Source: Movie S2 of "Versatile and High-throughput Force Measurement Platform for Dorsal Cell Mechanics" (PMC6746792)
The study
The authors grow cells in a microfluidic channel, attach 2.8 µm ligand-coated beads to the upper (dorsal) cell surface, push on the beads with controlled fluid flow, and track them to measure cell mechanics.

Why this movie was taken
It is the representative example of the viscoelasticity measurement. The cells are MDA-MB-231 human breast carcinoma cells; the beads carry anti-integrin α5 antibody. Flow from a syringe pump is switched on and later off; 600 or 1000 µl/min was used, and which one applies here is not stated. Left: bright-field time-lapse (10X objective), inverted so that beads look bright and the background dark; there is no fluorescent marker. The pink arrow gives the flow direction. A thin circle and red line are overlaid on one bead, apparently from the tracking software. Right: a plot of displacement (µm) against time (s), built up as the movie runs; its axes rescale. Images were taken every 0.5 s for 3 min. No scale bar is visible.

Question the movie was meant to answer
How does the position of a cell-bound bead change over time when flow is applied and then removed?

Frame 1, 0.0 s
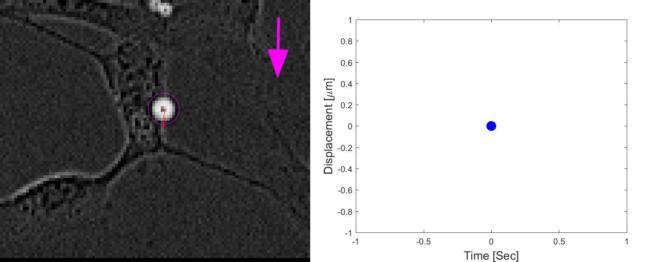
The bead is a handle on the mechanical linkage that runs from integrin to the cytoskeleton in a breast carcinoma cell. Its antibody coat binds α5 integrin, which normally pairs with β1 as a fibronectin receptor. In other adherent cells, clustered, ligand-bound integrins recruit talin and vinculin, which couple them to the actin cortex lying on crosslinkers and myosin. Pushing the bead should therefore load the dorsal membrane and cortex. An elastic network would stretch at once and spring back, whereas crosslinker turnover and filament sliding would add slow creep and leave some displacement behind. The experiment separates these by switching flow on, then off.

The MDA-MB-231 cell is spread, with a granular, probably organelle-rich body tapering into thin processes, the elongated mesenchymal shape typical of this line. The tracked bead sits at the margin of that body, just upstream of where the processes branch, so drag will pull it along the cell toward the branch point. The cortex there may differ from that over the nucleus. The plot holds only its zero point, so this is the reference position. One frame cannot show how firmly the bead is coupled to actin, and the arrow gives flow direction, not proof that flow has begun.

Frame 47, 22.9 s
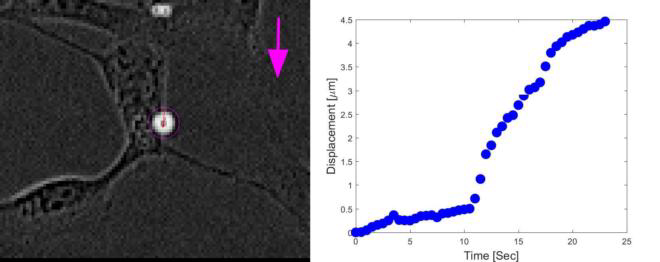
The cortical linkage under the bead is yielding to flow, first quickly and then more slowly, as a viscoelastic material would. For about 10.5 s the bead only wanders roughly 0.5 µm, about as much sideways as downstream. The cell's edges hardly move in that time, so slow actin movement in the cortex is more likely than stage drift. The bead then moves sharply downstream, gaining over 1 µm in about 1.5 s and losing its sideways offset, so drag probably began or rose here.

The bead keeps creeping to about 4.5 µm, probably as crosslinkers unbind and filaments slide. It briefly accelerates near 17.5 s, while the cell's processes are already slowing, which favours bond slippage over a surge of flow.

The flow also strains the cell itself. From about 14 s its processes bend downstream by roughly 0.5-1.3 µm, and a dark granule in the swelling on one process slides about 6 µm. Granules of the body beside the bead shift by only about 0.3 µm, so most of the bead's travel is still local. Because the bead has moved more than its own diameter, rolling, sliding or a membrane tether may contribute.

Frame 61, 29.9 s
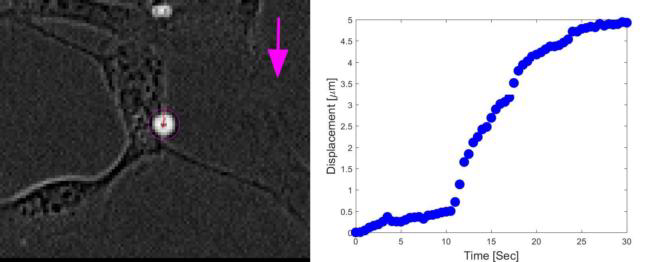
The linkage under the bead is approaching a balance in which cortical resistance nearly matches the drag. The bead gains only about 0.5 µm, ending near 4.9 µm, and after 27 s it creeps at roughly 0.02 µm/s, compared with about 0.35 µm/s between 12 and 18 s. The processes also slow and stay bent downstream by about 0.6-1.4 µm, so flow is still on.

Most of the readily relaxing crosslinks have probably already given way, leaving the load on longer-lived actin connections. Integrin-talin-vinculin reinforcement could also contribute, as force strengthens such links in other cells, but a passive network would level off too.

The levelling is not perfectly smooth: near 24 s the bead jumps almost 0.2 µm and stays there. Several processes shift downstream by about 0.1-0.2 µm over the same second or so, which makes a small rise in drag more likely than bonds letting go only under the bead.

If flow is now steady, the near-plateau weakens the case for continuous rolling or sliding, but a tether that has stopped extending remains possible.

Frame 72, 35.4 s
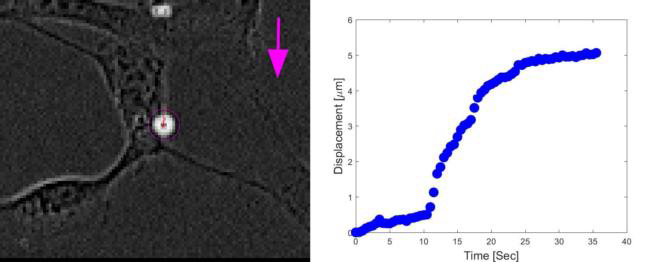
The linkage under the bead is holding against the flow, with only a trace of slow yielding left. The bead gains about 0.15 µm in 5.5 s to reach roughly 5.1 µm. That is still about 0.02-0.03 µm/s, so the creep has settled to a nearly steady rate rather than continuing to fade, and there is no recoil to suggest that the flow has stopped.

This rate is no faster than the bead's drift before the main displacement (about 0.03-0.05 µm/s), so it need not be driven by drag. It could be slow viscous flow of the cortex as crosslinkers and filaments turn over, but the cell's own actin movement would look the same. Stage drift is an unlikely cause, because the most exposed swelling on the process hardly moves meanwhile.

No further jump like the one near 24 s occurs; point-to-point wobble is within tracking noise. The processes stay bent, so the cell as a whole is still loaded. How much of the 5 µm is stored elastically remains unknown until the bead is unloaded.

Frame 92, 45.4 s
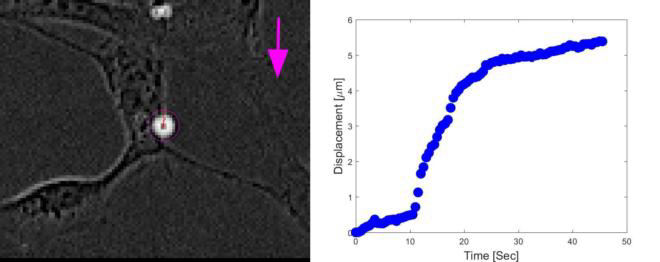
The linkage under the bead yields a little further, but probably because the load rose slightly rather than because the cortex flows freely. The bead gains about 0.3 µm in 10 s, reaching roughly 5.4 µm. Most of this comes between about 35 and 39.5 s, and over the same seconds the cell's processes bend downstream by a further 0.1-0.2 µm. A shared step like this points to a small increase in drag, though a slight shift of the whole field could add to it.

The average of 0.03 µm/s is therefore not clean creep at constant load, and does not show whether the network is still slowing towards a limit. Crosslinkers unbinding and rebinding under load, slow bond slippage or tether extension could all add to the bead's movement.

The bead then pauses, with a dip of under 0.1 µm too small to call recoil, before resuming more slowly. The processes stay bent, so the flow has not stopped.

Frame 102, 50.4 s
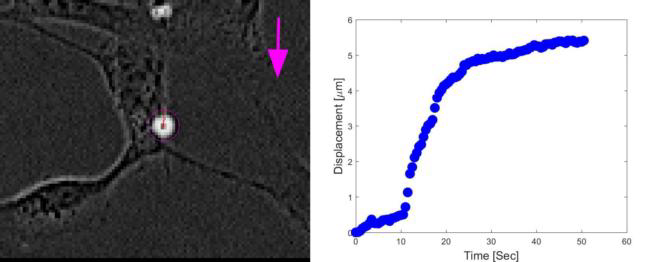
The linkage under the bead is now carrying its load with almost no further yielding. The bead stays near 5.4 µm for the whole 5 s, wavering by less than 0.1 µm, whereas creep at the earlier 0.03 µm/s would have added about 0.15 µm. Nothing recoils, so the drag has probably not been removed.

The cortex may be nearing a solid-like limit, with long-lived crosslinks or integrin-actin bonds bearing the force. However, the bead also paused near 30-33 s and 40-42 s and then moved on, so this may be another rest between small yielding steps, as would happen if bonds let go intermittently or the load varied a little.

The processes stay bent and move no further, by less than 0.05 µm, so the whole cell is near a balance with the flow. A tether that has stopped extending would look the same until the load comes off.

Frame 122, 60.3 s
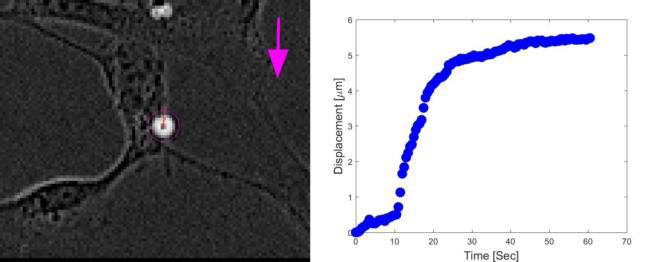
The linkage under the bead is now behaving mostly like a stretched solid, bearing its load with barely any further creep. The bead gains less than 0.1 µm in 10 s, ending near 5.5 µm. From about 46 s the average rate is below 0.01 µm/s, several times slower than the 0.03 µm/s before it, and this standstill has outlasted the earlier pauses. The creep is therefore probably fading, although the residual rise is too close to tracking wobble to call it finished.

The remaining connections probably turn over slowly or share the force widely enough that few let go on this timescale. Reinforcement at the integrins could look the same, as could a fully extended tether. The bead does not recoil, and the processes stay bent with at most about 0.1 µm of further give, so flow is probably still on and the stored elastic fraction remains untested.

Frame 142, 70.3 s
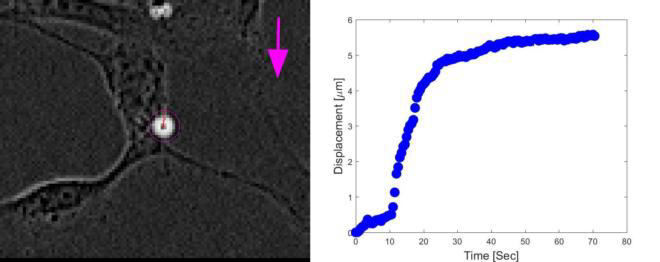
The linkage under the bead still holds nearly solid, but the longer record suggests that it has not stopped yielding. The bead gains a little under 0.1 µm in 10 s, ending near 5.55 µm. Most of this comes around 65-67 s after a flat stretch, and the bead then stays near the new level. That step alone is barely above tracking wobble, but the total rise since about 46 s is roughly 0.15 µm, so the residual movement I could not separate from noise at 60.3 s is probably real, at about 0.006 µm/s.

Such weak creep under load would fit a cortex whose few remaining short-lived crosslinks or integrin-actin bonds occasionally let go and pass force to their neighbours. The bent processes do not advance with the bead over these 10 s, so neither stage drift nor a rise in flow is a good explanation, though slow cell movement beneath the bead could still contribute. With no recoil the stored elastic part is still untested.

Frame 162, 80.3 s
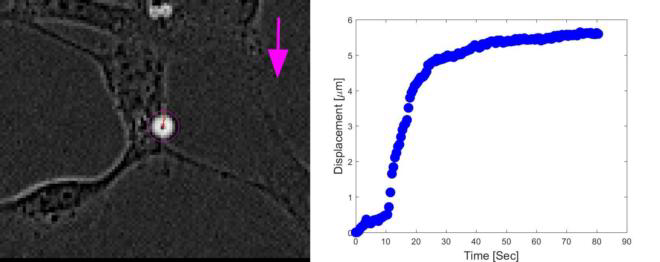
The linkage under the bead continues to bear its load with only the faint creep noted at 70.3 s. The bead gains roughly 0.05-0.1 µm, mostly by about 75 s, then stays near 5.6 µm. Neither that small rise nor the flat stretch after it stands clear of tracking wobble on its own, but the average is compatible with the 0.006 µm/s estimated since 46 s. The residual yielding has therefore neither sped up nor clearly ended.

About 70 s after the main displacement began, the bead has not started to run downstream, so the integrin bonds or whatever else holds it are not failing progressively. Long-lived actin crosslinks probably carry most of the force, though a tether at its limit would still fit. The processes stay bent downstream, and without any recoil the flow is probably still on, leaving the elastic share of the displacement untested.

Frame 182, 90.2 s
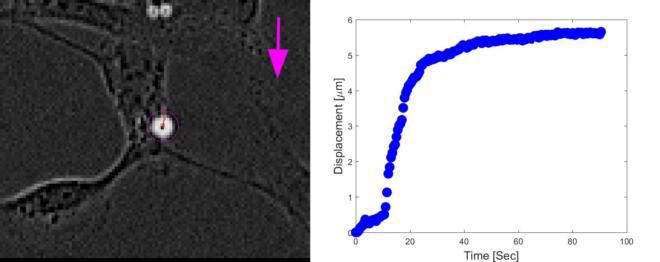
The linkage under the bead is holding its load with almost no downstream yielding. The bead stays near 5.6 µm for the whole 10 s, and a last point slightly above the others is within tracking wobble. It has been level since about 75 s, whereas creep at the 0.006 µm/s estimated earlier would have added about 0.09 µm over those 15 s. That creep may be fading, although earlier rests also ended in small steps.

This favours a cortex whose quickly relaxing connections are largely spent, with the force resting on actin crosslinks and integrin bonds that outlast these tens of seconds. A tether at its limit would look the same. Since about 75 s the bead has also shifted about 0.2 µm sideways, toward the cell body, which the distance trace hardly registers. Flow along the channel would not push it that way, so slow movement of the living cortex is probably carrying it. The bead is not pulled back upstream and the processes stay bent, so flow is probably still on and the elastic share remains untested.

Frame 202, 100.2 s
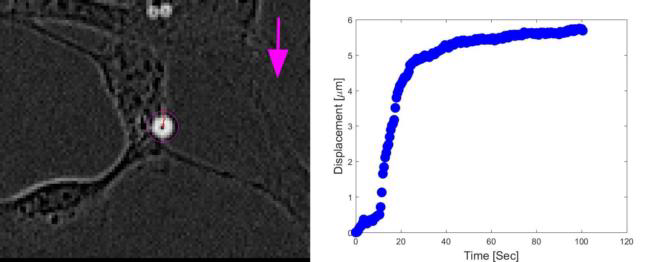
The linkage under the bead has yielded a little again, so its resting state was a pause rather than the end of creep. The bead rises by about 0.1 µm, mostly between 92 and 95 s, then stays near 5.7 µm. Averaged from 75 s, that is about 0.005 µm/s, close to the 0.006 µm/s estimated earlier, so my 90.2 s suggestion that the creep was still fading now looks doubtful.

The pattern of long rests broken by small advances would fit a loaded cortex in which a few crosslinks or integrin-actin bonds occasionally let go and the neighbouring ones take up the force. Each step is barely above tracking wobble, however, and a slight change in flow or stage position could mimic it. The last point dips by under 0.1 µm, too little to call recoil. The processes stay bent downstream, as they would with flow still on, and the elastic share of the displacement is still untested.

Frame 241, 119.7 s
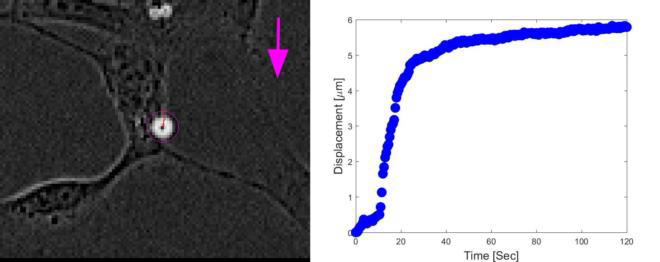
The linkage under the bead keeps giving way very slowly. The bead gains roughly 0.1 µm in 19.5 s and ends near 5.8 µm without recoil; the small bumps along the way are no larger than tracking wobble. That is about 0.005 µm/s, and since 46 s the bead has crept almost 0.4 µm in total, well above that wobble.

About 110 s after the main displacement began, the linkage has therefore neither locked nor failed. Crosslinkers and integrin-actin bonds probably release over a broad range of lifetimes, so a few slow ones are always still letting go. In magnetic-tweezer pulls lasting 2 s, cells of this line creep as a weak power law, with a rate that falls gradually (PMC8144563). Here the trace is too noisy to tell such slow fading from a small constant flow.

The processes stay bent, but most do not advance with the bead, so stage drift is unlikely to account for the creep; slow cell movement beneath the bead could add to it. The elastic share is still untested.

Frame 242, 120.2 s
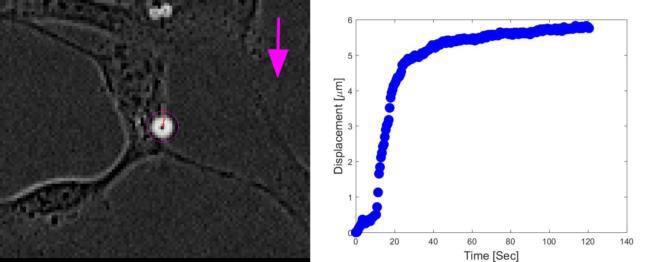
The linkage under the bead did not measurably change in this single 0.5 s sampling step. The bead stays near 5.8 µm, and its newest position is lower than the one before by well under 0.1 µm, which is within tracking wobble. The trace looks steeper and more compressed only because the time axis now runs to 140 s.

At about 0.005 µm/s the cortex would creep only a few nanometres in this time, so the standstill neither supports nor weakens the slow yielding described at 119.7 s. It does show that no sudden unloading has occurred: an elastic network released from drag should begin to spring back within a step or two, and the bead shows no clear upstream movement. The processes are also still bent downstream, so flow is probably still on and the elastic share of the displacement is still untested.

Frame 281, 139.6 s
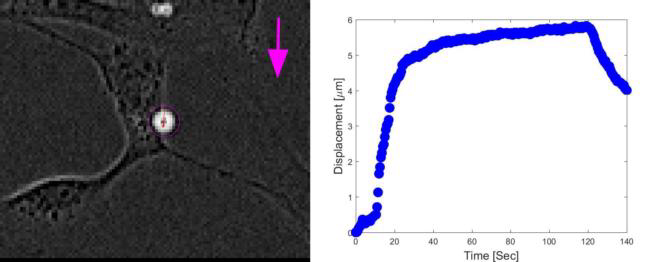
The linkage under the bead is springing back, showing that part of the earlier stretch was stored elastically. The bead reverses at about 121 s and moves upstream, from near 5.8 to about 4.0 µm. The cell's bent processes begin to straighten within about a second of this, so flow has almost certainly been switched off. Different parts return by different amounts, from about 0.2 µm at the branch point to about 0.9 µm along the swollen process, and body granules move little, so this is relaxation and not stage drift.

The recoil has no abrupt jump: it slows from roughly 0.15 µm/s to about 0.06 µm/s. The processes complete half of their return by about 124-125 s and little more after 130 s. Drag must therefore have fallen quickly, and decaying flow cannot explain why the bead is still moving. Strained actin and membrane probably pull it back against internal friction from crosslinkers and cytoplasm.

About 30% of the total displacement has been recovered so far. The bead stayed attached, and irreversible rolling or sliding cannot account for all of its movement. A retracting tether remains possible, and active myosin pulling could contribute. Several processes also remain partly bent, so incomplete return is not peculiar to the bead.

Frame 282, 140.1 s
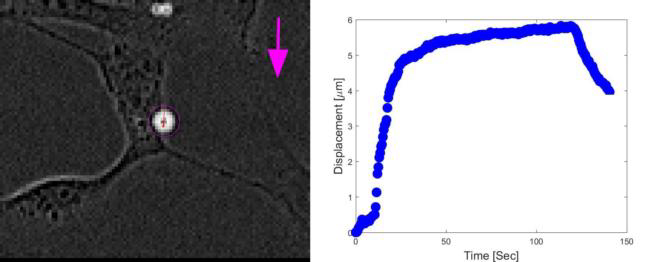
The linkage under the bead shows no measurable further recoil in this single 0.5 s sampling step. The bead stays near 4.0 µm; at the latest return rate of about 0.06 µm/s it would move only 0.03 µm upstream, less than the tracking wobble. The recoil looks steeper only because the time axis now extends to 150 s.

The step therefore cannot tell whether the strained actin and membrane are still pulling the bead back or have begun to settle. It does show that the bead neither snaps back nor slips downstream, so the bonds holding it have survived unloading so far. The processes do not bend again, so drag has not visibly returned. About 4 µm of displacement remains, and only a longer stretch of recovery can show how much of that the cortex will keep.

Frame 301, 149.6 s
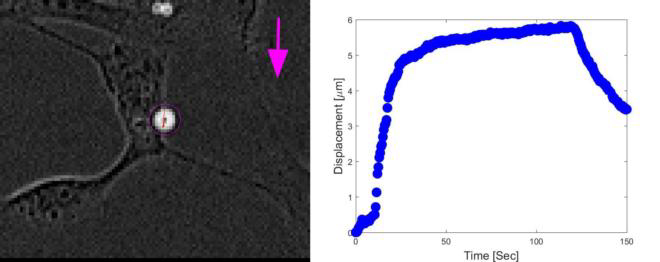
The linkage under the bead is still pulling it back, and the step at 140.1 s was only too short to show it. The bead moves about 0.5 µm upstream, from near 4.0 to about 3.5 µm, at roughly 0.07 µm/s until about 146.6 s and then nearer 0.03-0.05 µm/s. The last few seconds are too few to tell whether it is settling or just pausing, as it did during creep.

About 40% of the displacement has now been recovered. Strained actin and membrane probably lose tension as they shorten, so the driving force fades against internal friction. Loading carried the bead over 4 µm in about 13 s, yet 29 s of recoil has returned only about 2.3 µm. This asymmetry would fit crosslinks that released under load and rebound in new positions, storing less elastic energy, although bead slippage could also contribute. Lingering flow is a poor explanation, because the processes straightened within the first seconds and now move by only about 0.1 µm or less while the bead travels on. This late part of the recovery is therefore local to the bead.

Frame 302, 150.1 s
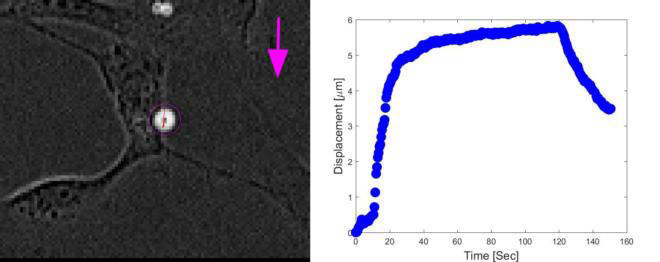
The linkage under the bead shows no measurable recoil in this single 0.5 s sampling step. The bead stays near 3.5 µm. Even at the latest return rate of about 0.03-0.05 µm/s, the strained actin and membrane would pull it only about 0.02 µm upstream, which is within tracking wobble. The recoil looks steeper only because the time axis now runs to 160 s.

The step therefore cannot decide whether the slowing since about 146.6 s means that the stored tension is nearly spent or is only a rest. The similar standstill at 140.1 s was followed by another 0.5 µm of return, so the roughly 3.5 µm that remains should not yet be read as permanent deformation. The bead is still attached and does not slip downstream, and the processes rest at their partly straightened positions.

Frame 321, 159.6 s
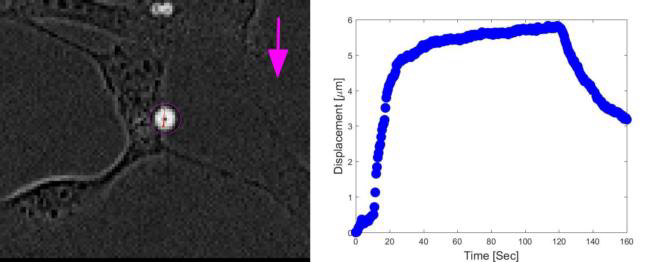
The linkage under the bead is still recoiling, so the rest at 150.1 s was another pause and not the end of recovery. The bead moves about 0.3 µm upstream to near 3.2 µm, averaging roughly 0.03 µm/s, with a nearly flat stretch around 153-155 s. The slowing since about 146.6 s has therefore held, and about 45% of the displacement is now recovered.

The recoil rate has roughly halved twice since its early phase, as expected if strained actin and membrane lose tension while pulling against internal friction. If that fading continued with a single time constant of about 20 s, only another 0.5 µm or so would return, leaving over 2 µm for crosslink rearrangement or bead slippage to explain. Cells often recover with a long, slow tail, however, so this could overestimate the permanent share. The cell's margin and branch point stay in place, so the recoil remains local; tether retraction or myosin pulling could still contribute.

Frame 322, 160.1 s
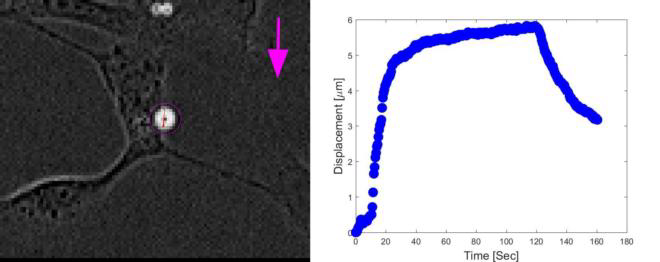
The linkage under the bead shows no measurable recoil in this single 0.5 s sampling step. The bead stays near 3.2 µm. At the recent average of about 0.03 µm/s, the strained actin and membrane would draw it only about 0.015 µm upstream, which is below tracking wobble. The recoil looks steeper only because the time axis now runs to 180 s.

The step therefore cannot test the forecast made at 159.6 s, that a single fading process would return only about another 0.5 µm. The bead was still moving upstream over the few seconds before this step, so the stored tension was probably not yet spent, and the remaining 3.2 µm is not yet a measure of permanent rearrangement. The bead remains attached without slipping downstream, and the processes stay where they settled, some still partly bent.

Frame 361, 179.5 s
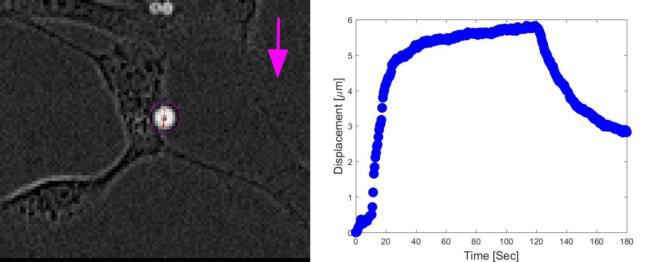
The linkage under the bead is still recoiling but is close to settling, with roughly half of its displacement recovered almost 60 s after unloading began. The bead moves about 0.35 µm upstream to near 2.85 µm, at roughly 0.03 µm/s until about 165 s and then nearer 0.01 µm/s. The forecast at 159.6 s predicted about 0.3 µm by now, so one fading process of about 20 s describes this stretch well, although a slower tail is not excluded.

The margin and branch point move by only about 0.1 µm, so this late recoil is local. Strained actin and membrane have probably spent most of their stored tension. The remaining displacement probably reflects crosslinks and integrin-actin bonds that reformed in new positions under load, though bead slippage or part of the early drift could account for some of it. Residual flow is unlikely, because the tip of the swollen process is almost back where it began. Other parts of the processes remain 0.4-0.9 µm downstream, so the cell also kept some of its deformation elsewhere.

Overall, the bead reports a viscoelastic response: fast yielding, fading creep, then slow, partial recovery. Because recoil may not be complete when the recording ends, the permanent share is at most about half, and a tether or myosin contribution remains unresolved.

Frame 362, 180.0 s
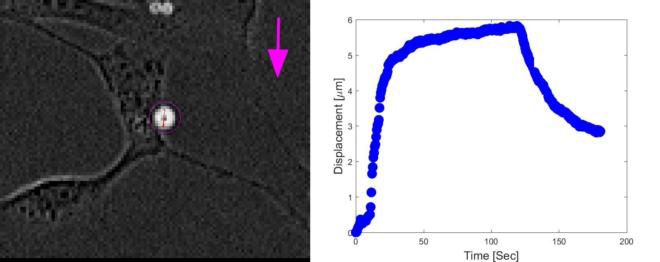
The linkage under the bead shows no measurable recoil in this last 0.5 s sampling step. The bead stays near 2.85 µm. At about 0.01 µm/s, the strained actin and membrane would draw it back less than 0.01 µm, well below tracking wobble. The recoil looks steeper only because the time axis now runs to 200 s.

The last few points look nearly level, but earlier rests during recovery ended in further return, so this does not show that the stored tension is spent. The bead also stays attached, so the bonds holding it have survived both loading and about a minute of unloading. Roughly half of its displacement remains, and parts of the cell's processes also stay up to about 0.9 µm downstream of where they began. Retained deformation is therefore not confined to the bead, although its nearly 3 µm is far more than the cell around it has kept. It is probably mostly cortical rearrangement, but only a longer recording could separate that from a slow recovery tail or bead slippage.

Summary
The bead loads α5 integrin and, probably through talin and vinculin, the dorsal actin cortex of a breast carcinoma cell. It wandered about 0.5 µm by 10.5 s, partly sideways, then moved sharply downstream, reaching about 4.7 µm by 24 s. The linkage then resisted increasingly, and creep faded from about 0.35 to 0.03 µm/s, then to about 0.006 µm/s after 46 s, peaking near 5.8 µm at 120 s. Integrin bonds and long-lived crosslinks probably carried most of the load while short-lived connections let go. From about 14 s the flow also bent the cell's processes downstream by up to about 1.8 µm, while granules in the body beside the bead moved much less.

From about 121 s the bead recoiled without an abrupt jump, first at roughly 0.15 µm/s and finally at about 0.01 µm/s, ending near 2.85 µm. The strained network therefore stored some energy elastically and returned it against internal friction. The processes straightened too, but mostly within the first 5-10 s, and several remained partly bent. About half the bead's displacement remained, probably reflecting rearranged crosslinks, though bead slippage or unfinished recovery could contribute.

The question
The movie clearly answers how this bead moves. After the main displacement starts near 10.5 s, the bead advances quickly and then creeps (50.4 and 100.2 s). After about 121 s it returns slowly and incompletely (149.6 and 180.0 s), as expected for a viscoelastic linkage.

The movie answers the mechanical question only partly. The arrow never changes, so flow timing is inferred, although the bending and straightening of the processes supports it independently. The flow rate is unstated, so force and stiffness cannot be calculated, and small steps shared by bead and processes near 24 and 35-39.5 s suggest that the load was not perfectly constant. Recovery may not have finished at 180 s, so the permanent share is at most about half, and this is one bead on one cell.

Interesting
First, recoil was much slower than loading: over 4 µm took about 13 s, but 59 s returned only about 3 µm, with a time constant near 23 s. Slowly decaying flow cannot be the main cause, because the processes completed half of their return by about 124-125 s. Crosslinks may have rebound in new positions under load. Confidence in the asymmetry is high and in its cause moderate; repeating the test with myosin or crosslinker inhibition would help.

Second, the bead accelerated near 17.5 s while the processes were already slowing, so a group of bonds may have let go under it. The jump near 24 s is different, because the processes shifted too, which points to a change in drag. I have low to moderate confidence; faster imaging with stationary reference beads, and with talin knocked down, could test this.

Third, the two touching beads upstream behaved differently. One moved about 2.7 µm downstream, starting about 3 s after the tracked bead, and recovered about 60%; its partner moved only about 0.5 µm and returned to its start or slightly past it. Coupling or stiffness may therefore vary between dorsal sites. Confidence is low because the two beads touch, and one is cut by the edge of the field at first. Tracking many single beads alongside labelled actin would test it.

